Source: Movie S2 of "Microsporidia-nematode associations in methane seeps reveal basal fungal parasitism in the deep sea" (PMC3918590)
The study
The authors collect nematodes from methane seeps at Hydrate Ridge, on the Pacific Ocean floor off Oregon, and examine which microorganisms are associated with them, using light and electron microscopy, staining and ribosomal DNA sequencing.

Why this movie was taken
Some worms were kept in the laboratory after the cruise, at 4°C in the dark in semi-dysoxic conditions (bottles half filled with sea water and seep sediment, flushed with nitrogen). The movie shows a Desmodora marci female about two weeks after collection; this worm was also examined by Nomarski microscopy for microbes inside its body. In these cultures viability was judged from locomotion. It is a single greyscale transmitted-light view of 150 frames, 640 by 480 pixels, with no fluorescent marker, labels, clock or scale bar. Dark clumps and other objects are also in the field; the paper does not identify them. Frame interval, playback speed and magnification are not stated.

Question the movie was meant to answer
What is the condition of the worm after about two weeks in laboratory culture, and what movement, if any, does it show?

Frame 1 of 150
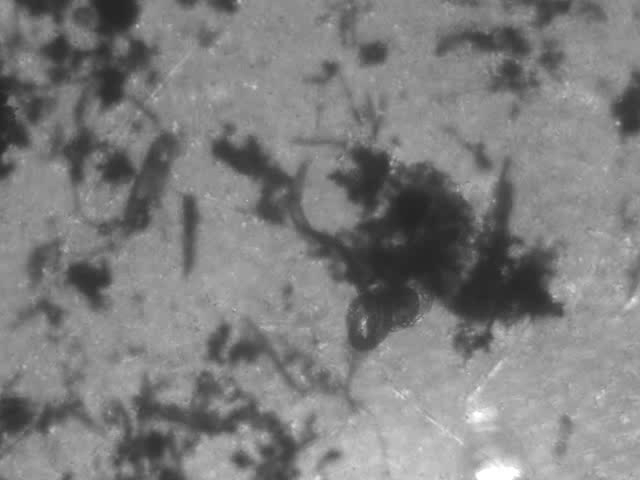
The subject is a female *Desmodora marci*, a free-living marine nematode, kept for about two weeks in cold, oxygen-poor sea water with seep sediment. Nematodes in general have a tough, elastic cuticle around pressurised body fluid, with longitudinal but no circular body-wall muscles. When muscle on one side shortens, the pressurised body bends rather than collapses, and alternating dorsal and ventral contraction sends waves along it; pushing against grains or debris turns those waves into travel. Movement therefore tests whether nerves, muscle, internal pressure and energy supply still work after the culture period, which is why locomotion served as the sign of viability.

In this frame the worm is probably the slender, smooth-edged body that curves into the large dark aggregate, with the tight loops at the aggregate's lower edge likely part of the same animal. The clump hides the connection, so I cannot trace it from head to tail or tell which end is which. The aggregate may be sediment and organic debris, perhaps bound by mucus, but its composition is unknown. The coil fits an actively flexed animal, yet a quiescent or dead worm can hold a curve too, so one frame does not show viability. Changes in the bends over later frames will decide.

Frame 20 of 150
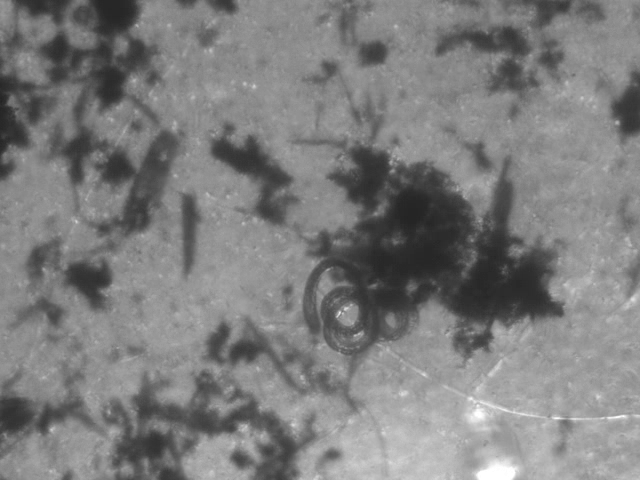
The worm is alive and bending under its own muscle power, which settles the doubt left by the first frame. Its free end first hooks over and draws back toward the aggregate, then swings the opposite way and arches down beside the coil. Meanwhile the main loop opens from a narrow slit into a ring, mostly early on, then roughly holds its shape. The surrounding clumps barely shift, so drift or flow cannot account for this.

Reversing the bend probably means that muscle on one side relaxed while the opposing side shortened, with internal pressure and the elastic cuticle keeping the body from buckling. So neuromuscular control survives about two weeks of culture, at least in this part of the body. The blunt, searching tip is probably the head, though no mouthparts are resolved. The loop's widening could be uncoiling or a tilt toward the viewer. The coil stays beside the aggregate, so this is repositioning in place, perhaps while anchored, rather than travel.

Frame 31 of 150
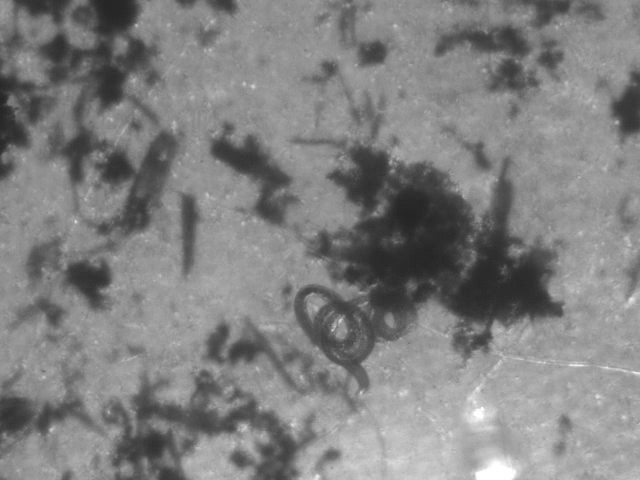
The worm is now pushing its free end past its own coil, so the swing seen earlier becomes a sustained reach. The tip slides down the coil's flank, crosses its lower edge about midway through the interval, then emerges beyond it and curves into a short hook. The arch behind it sinks away from the aggregate and tightens against the coil, as if body length were being fed forward. The main coil narrows to an oval, through tightening or tilting, while the smaller loop beside the aggregate hardly moves.

One end is advancing while another region holds its place, which probably means that muscle activity differs along the body, with the small loop acting as a brace or being caught in debris. The motion is steady rather than jerky, arguing against isolated twitches. A fine bright thread beyond the coil glides on as it already did before the tip crossed, so it is probably drifting independently rather than being tugged. This remains local reaching: the whole animal has not travelled.

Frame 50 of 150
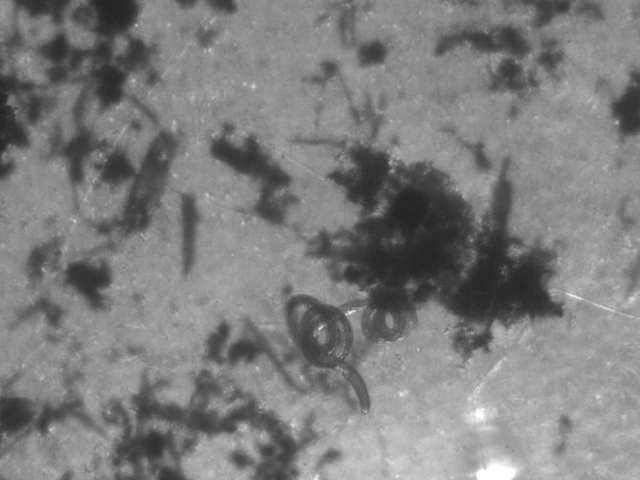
The worm keeps feeding its free end out of the coil, and the projecting length increases clearly. The short hook opens into a gentle arc as the tip swings outward until about the middle of the interval. It then swings back while still lengthening, partly because the main coil is now carrying it away from the aggregate. Meanwhile the small loop stays in place, and the body segment joining it to the main coil becomes a longer, more exposed bridge. That supports the two coils being one animal.

A nematode's body changes length only modestly, so the added reach most likely comes from turns sliding past one another and unwinding. Muscle probably relaxes on the inside of the hook while bending continues in the coil behind, with the small loop again serving as a brace or remaining snagged. The bright thread beyond the aggregate keeps gliding without matching the worm's movements, which again points to independent drift. The animal remains active, but still anchored beside the clump.

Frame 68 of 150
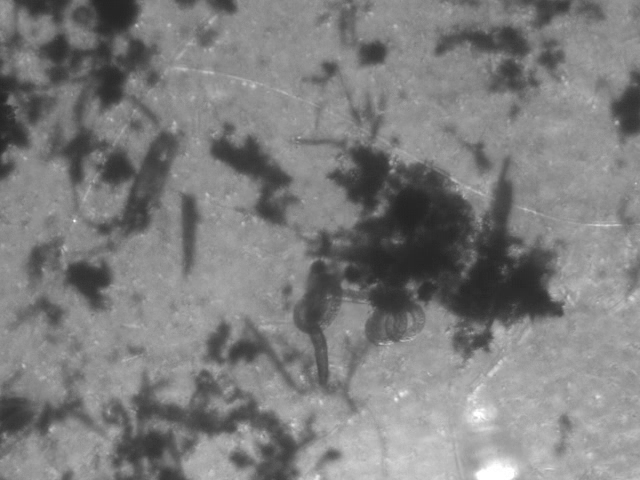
The worm has switched from reaching to turning its coils in three dimensions. At first its free end swings steadily back beneath the main coil and straightens, without projecting much farther. Then, late in the interval, the main coil turns nearly edge-on, its upper turn closing and rising toward the aggregate, while the smaller coil fans from a compact ring into overlapping turns seen obliquely. That shows the coils are stacked helices rather than flat loops. It also corrects my view of the small coil as a passive brace: it stays at the aggregate but can change shape.

The two coils change together while the bridge between them remains, so twist or tension probably passes along the stiff, pressurised body, though muscle could also be acting in both places. The small coil may be held by debris or by adhesive tail-gland secretion, which many marine nematodes produce; no attachment is resolved. The animal remains vigorous but still does not travel.

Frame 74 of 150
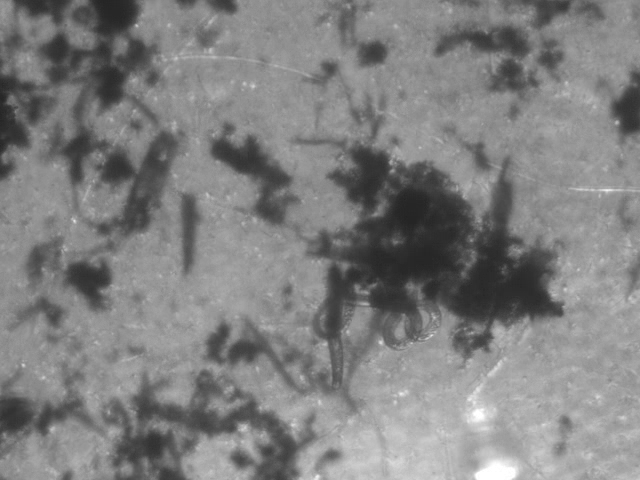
The worm is still rotating its coils, and now both move sideways together along the aggregate's lower edge. The main coil resolves from a compact bundle into an open ring crossed by a straight, nearly edge-on length of body, while the smaller coil's overlapping turns spread into distinct loops. The free end stays straight and projects about as far as before, carried along with the main coil. These changes are gradual, and the surrounding clumps stay put, so general drift is unlikely.

The bridge keeps nearly the same length as the coils shift, which supports mechanical coupling through the pressurised body. Muscle is probably changing the coils' twist and pitch, although tilt and focus also make the turns look more separate. The smaller coil's displacement shows that its visible loops are not fixed in place, weakening my earlier brace idea; any anchor would have to be a point hidden in the debris. The worm repositions slightly without undulating away.

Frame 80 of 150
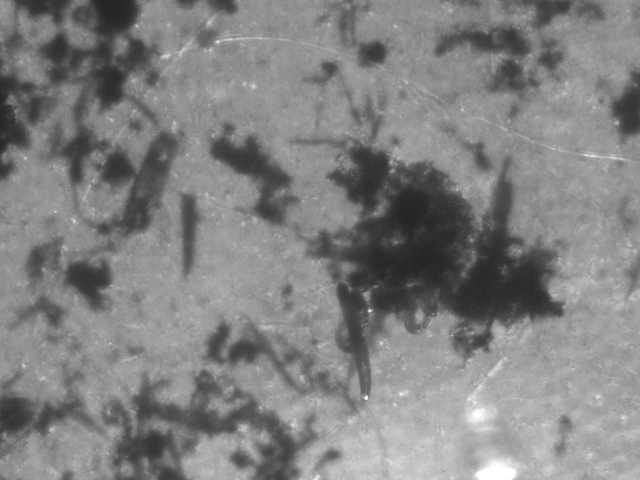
The worm is drawing its two coils closer together while its free end swings back across. The main coil moves steadily toward the smaller one and tilts as a unit, its upper turn coming clear of the aggregate, and the free end swings with it and reaches slightly farther out. Meanwhile the smaller coil's spread loops close into one compact ring and withdraw partly beneath the aggregate. The exposed bridge shortens, so the near-constant spacing I described before did not last: the coils are linked flexibly, not rigidly.

Muscle in the hidden or bridging region is probably bending that segment into a turn, pulling the main coil along, though part of the bridge may simply have tilted or slipped behind debris. *Desmodora* has a coarsely ringed cuticle (PMC8475547), which probably lets a stiff body bend tightly without kinking. In a *D. marci* female imaged at high magnification the rings are only about 1 µm apart on a body about 100 µm wide, far too fine to resolve here, so the beaded glints on the coil's flank and the bright spot at the tip are probably refraction. The worm remains active, without net travel.

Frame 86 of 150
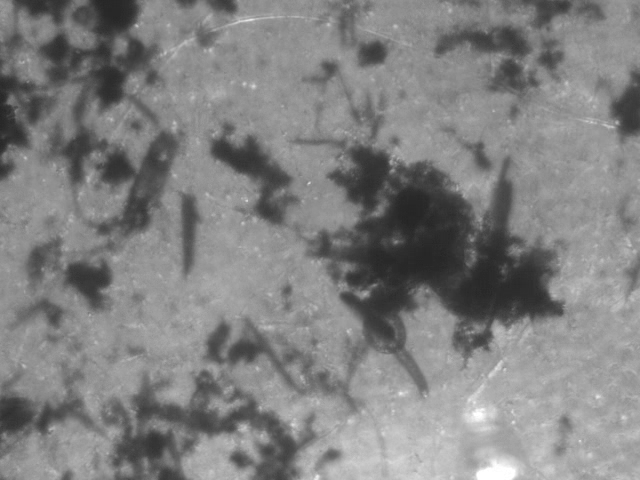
The worm is swinging and rolling its main coil about the coil's upper end, which stays near the aggregate's lower edge, while the rest of its body withdraws into cover. The free end keeps sweeping in the direction it had already started and stays about as long, so it is being carried round rather than fed out. The coil's open turn, which had bulged on one side of the dark, steeply tilted stretch of body, comes round to encircle its other side. Over the same frames the smaller coil slides up and sideways, shows only as an arc, and is then hidden behind the aggregate.

Because these movements coincide, muscle bending in the hidden segments is probably twisting the whole body, with torque passing through the pressurised cuticle. The smaller coil may be retracting or only tilting behind debris. Its disappearance further weakens the idea of that coil as a fixed brace; the upper end of the main coil now looks the better pivot. The motion remains smooth, without departure from the aggregate.

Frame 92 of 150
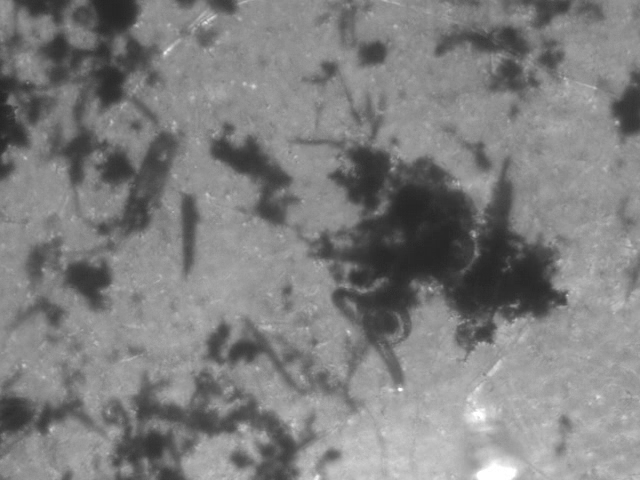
The worm is opening its twisted coil, so turns that overlapped at frame 86 now separate. The dark, tilted stretch at the coil's upper end gradually resolves into a hairpin bend, with one limb running back beneath the aggregate and the other leading down past the round turn. That turn also widens, while the free end swings inward beneath the coil without clearly lengthening. The hairpin's apex stays nearly in place, which supports a pivot there, but what I called the coil's upper end is a bend in a body that continues under cover.

Muscle is probably changing the bend and twist of neighbouring segments together, though rolling toward the focal plane could reveal the same turns without much unbending. Late on, a smooth, curved edge emerges at the aggregate's far margin. It may be a hidden loop of the worm, perhaps the withdrawn smaller coil, but no connection is visible. The animal is still actively rearranging its body without leaving the clump.

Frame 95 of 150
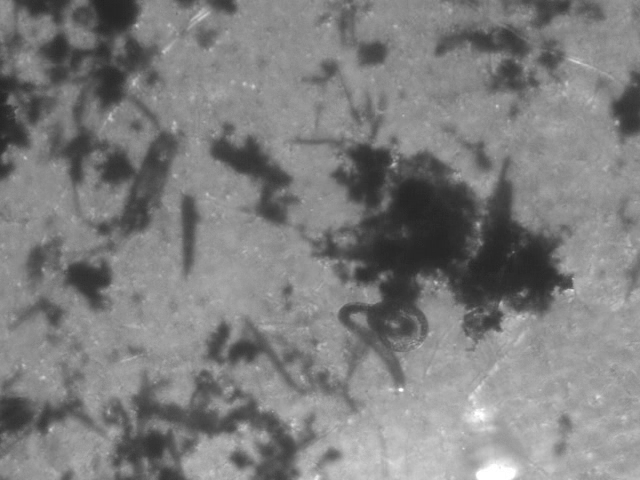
The worm is drawing its coil out from under the aggregate. The round turn enlarges steadily into a nearly complete ring around an inner turn, and the hairpin slides away from the debris, so its apex is not the fixed pivot I proposed. Its upper limb now seems to lead into the coil rather than simply back under cover. The free end hardly moves, so the rearrangement is in the body behind it.

As the coil grows, the smooth edge at the aggregate's far margin fades and is gone by the middle of the interval. If it was a hidden loop, body length is probably sliding from there into the coil, driven by bending muscle, although rolling toward the focal plane would also make the ring look larger and sharper. The adjoining lobe of debris shifts as well, while distant clumps stay put, suggesting that hidden body segments push or pull on it. The worm is therefore strong enough to strain its surroundings, still without leaving them.

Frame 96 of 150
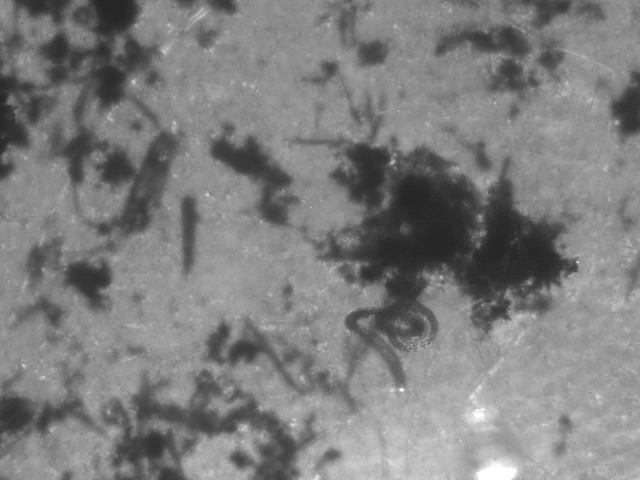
The worm is shifting its whole coil sideways in a single frame step, away from the hairpin side, and the debris it lies in moves with it. The ring and hairpin travel together by a similar amount while the tip of the free end stays almost still, so the free end takes up the displacement by swinging to a steeper angle. This is repositioning of the coil as a unit, with little further opening of its turns.

The aggregate's farther lobe also swings outward and upward, while the bulk of the clump and the distant debris stay put. That local response strengthens the idea that hidden body segments are pushing on the clump, probably by bending against it, although the worm could instead be carried by loose debris it is tangled in. The coil's flank looks more textured, probably because it has rolled into focus. The worm still has not left the clump.

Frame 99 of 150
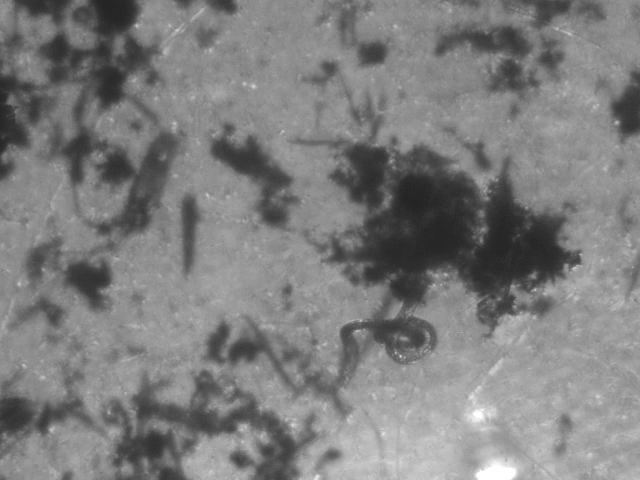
The worm is unbending its hairpin and pulling its coil clear of the aggregate. The free end sweeps away from the coil, fastest at first and then more slowly, so the sharp fold opens to roughly a right angle. This probably means that muscle on the inside of the fold relaxes while muscle on the opposite side shortens, and internal pressure helps keep the limb straight. The free end also blurs partway through, so some of the swing is probably out of the focal plane. Its tip ends against a debris strand, where it can no longer be separated clearly.

Meanwhile the coil moves outward almost as a unit and keeps its ring. A gap opens, exposing two slender links to the aggregate. The blurred one continues a strand already visible below the coil in earlier frames, so it is probably debris; the other is probably body continuing under cover, which would explain how the worm stays tethered. The upper part of the clump hardly moves, but the farther lobe rises a little more and is then held about three body widths from where it lay at frame 86. The worm is therefore keeping a sustained load on the debris, probably by prying with hidden segments, without yet breaking free.

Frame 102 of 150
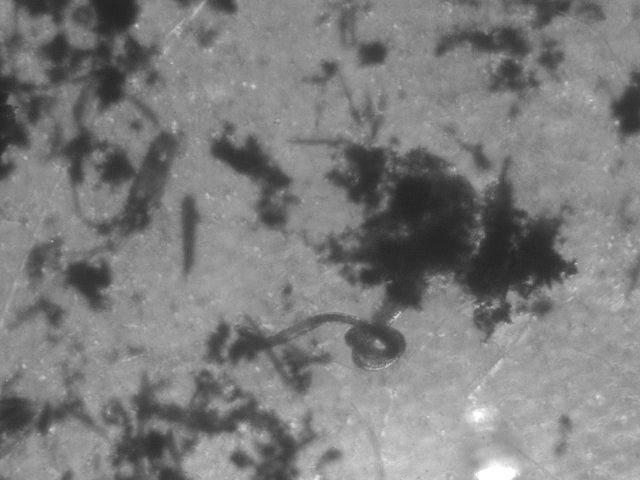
The worm is unfolding its free end into a long, shallow arc and driving it into the neighbouring debris. The bend beside the coil opens steadily, and the free end swings outward and up across the strand it had reached. The strand is shoved aside and bunched up, while most distant clumps stay still, so the worm is exerting real force. Muscle along the inside of the old bend is probably relaxing as the opposite side shortens. More body is visible, partly because the limb has come into focus and perhaps because coil turns are feeding into it.

The coil follows by roughly half its width, rolling so that another turn shows on its leading side. The two links to the aggregate come to overlap; a bright broken line along one matches the refractive rim on the worm's own coil, strengthening the idea that it is body. The aggregate's displaced farther lobe peaks near frame 100 and then starts to sink back, so the worm is probably easing its load on the debris, which recoils elastically. The worm is gaining ground but is still tethered, and its tip is lost among debris.

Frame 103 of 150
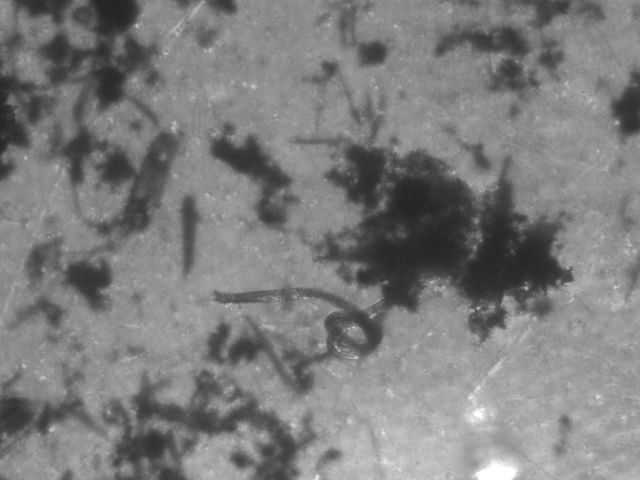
The worm lifts its free end clear of the neighbouring debris and straightens it in a single frame step. The limb swings up toward the aggregate's level and its tip is visible again, so the worm was not caught in the strand it had pushed, which stays behind. Muscle on the outer side of the swing is probably relaxing as the opposite side shortens, with internal pressure stiffening the limb. More length shows, partly because debris no longer hides it and perhaps because the coil feeds body out. The blunt end fits a head better than the conical tail of *Desmodora* (PMC8475547), though adhering debris could alter its outline.

The coil moves the same way and tilts, so its central opening widens. Behind it, a straight, bright-edged link to the aggregate is more exposed. The clump shifts slightly toward the worm while its farther lobe sinks back by about half a body width. The lobe's return looks like recoil after being pushed aside, but the clump's top moves slightly past its earlier resting place toward the worm, which supports the link being body under tension: the animal is pulling on its tether, not yet free.

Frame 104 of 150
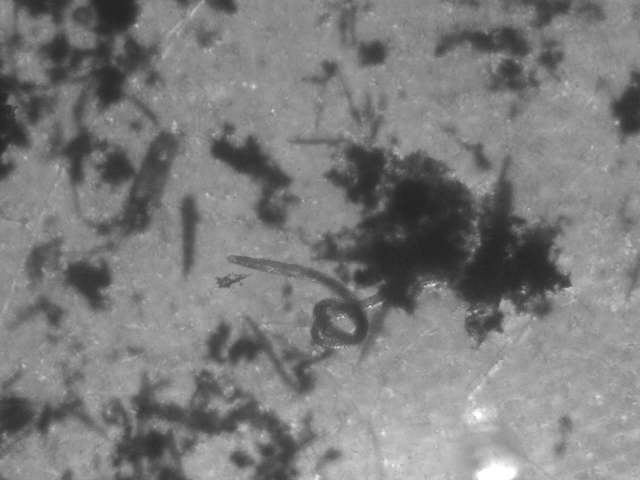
The worm keeps swinging its free end up toward the aggregate while its coil shifts away from the clump, and the tip shakes off a scrap of debris. The ragged scrap at the tip in frame 103 now lies separately, a little along the swing's path, so it was probably dragged briefly and then released. The cleaned tip is smooth and narrows to a rounded end, so the bluntness I read as head-like was at least partly debris, and head or tail is open again.

The limb sweeps as a gentle arc without projecting farther, which suggests bending near the coil, probably by one-sided muscle shortening, rather than feeding out of turns. The coil's shift keeps the bright-edged link in view, and its even width and glinting rim match the coil, supporting its identity as body. The blurred, tapering strand now stands apart from the coil while the coil moves on, so it is probably the second link and merely debris. Similar bright lines under the aggregate's edge may mark hidden body. The worm remains tethered.

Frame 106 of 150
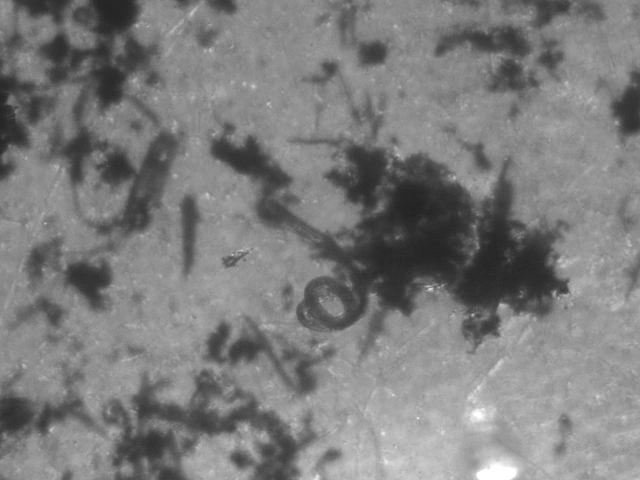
The worm carries its free end on round toward the aggregate until the limb lies across the aggregate's ragged margin and its tip overlaps the small neighbouring clump. The swing continues in both frame steps, and the limb straightens while its curve concentrates at the base, where it now runs smoothly into the coil's flank. Local one-sided muscle shortening at that base probably drives the sweep, with internal pressure keeping the rest straight. The limb blurs as it goes, so it is probably also leaving the focal plane, and the clump does not visibly yield, so contact is uncertain.

The coil shifts the same way and looks rounder, while the bright-edged link disappears behind the limb's base. The tether is thus hidden, not shown to be released. The blurred strand stays put as the coil moves, which supports it being debris. The shed scrap drifts after the limb without visible contact, probably drawn along by viscous water or by an unseen mucus thread.

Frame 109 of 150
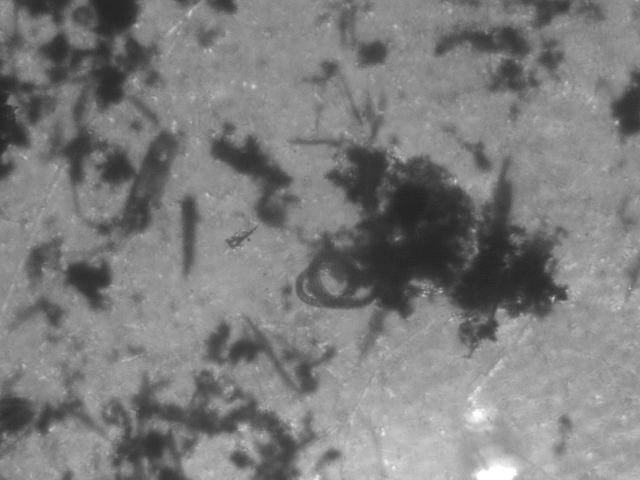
The worm completes its sweep by carrying the free end across the open gap and into the aggregate's outline. The limb steepens with each frame step, lying beside the upper lobe at frame 108 and hidden by frame 109. The small neighbouring clump stays put as the limb leaves, so the worm probably passed above or below it without pushing. Because the aggregate blocks transmitted light, the worm could now be over, under or within it.

The coil follows a little in the same direction. Its outer turn peels away from the inner ring and flattens into a long, shallow curve leading into the clump, opening a gap between them. Continued one-sided bending near the limb's base is probably drawing that turn out, with internal pressure keeping the curve smooth. The tip tapers at frame 107 but looks blunt when blurred at 108, so head or tail stays unresolved. After pulling outward, the worm has turned back into cover, which could be searching, shelter-seeking or simply the constraint of its tether.

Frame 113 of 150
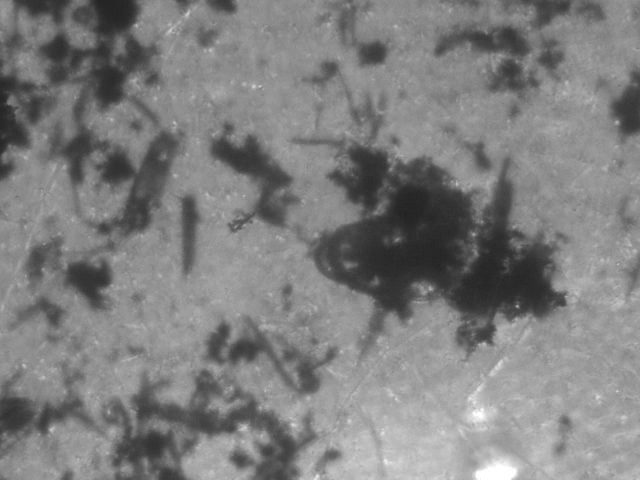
The worm is drawing its coil back under the aggregate, following the free end that went in before it. The coil moves inward and upward a little with each frame step, and its long outer curve closes against the inner ring, so the gap that had just opened is nearly gone. The ring's central opening is progressively covered, until only a blunt stack of turns protrudes. A smooth, blurred arch now runs from those turns into the clump's upper side, so the body probably enters cover along both flanks.

Bending muscle in the hidden segments is probably hauling the coil in, although the coil could instead be rolling beneath the debris. The main clump hardly shifts, so it is the worm that moves. The farther lobe settles to within about half a body width of where it lay before the worm displaced it, so the debris behaves as an elastic or hinged mass. The blurred strand below stays behind as the coil leaves, further supporting debris. The shed scrap drifts on more slowly, upward but not inward with the coil, which fits fading water motion or a weak current better than a mucus link. The earlier outward pull has thus been largely reversed, without escape.

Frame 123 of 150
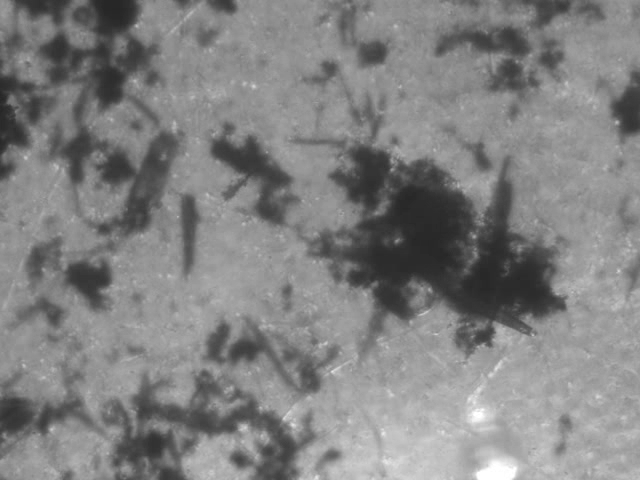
The worm is sending one end out along the far side of its cover while the coil finishes withdrawing. The blunt stack of turns slips inward and dims until, by frame 120, only ragged debris marks where it lay. A smooth, curved body edge then appears across the gap between the main clump and the neighbouring lobe and extends along that lobe's lower border. By frame 123 a straight, narrow end projects beyond it.

The coil's loss and the body's advance on the opposite side come in sequence, so turns are probably unwinding and feeding length forward. Bending muscle could push hidden segments against debris, although the worm may lie over or under the clump. The lobes hardly shift, so this is not the debris carrying it. At frames 122 and 123 a second curved edge begins to bulge beneath the main clump, where bright lines had shown earlier, so part of the body probably stays there and this is a reach through cover rather than a completed crossing. The emerging end may be the one that entered earlier, but continuity is hidden, and head or tail remains unclear. The shed scrap keeps drifting the other way, toward the small neighbouring clump, so it is probably not attached to the worm.

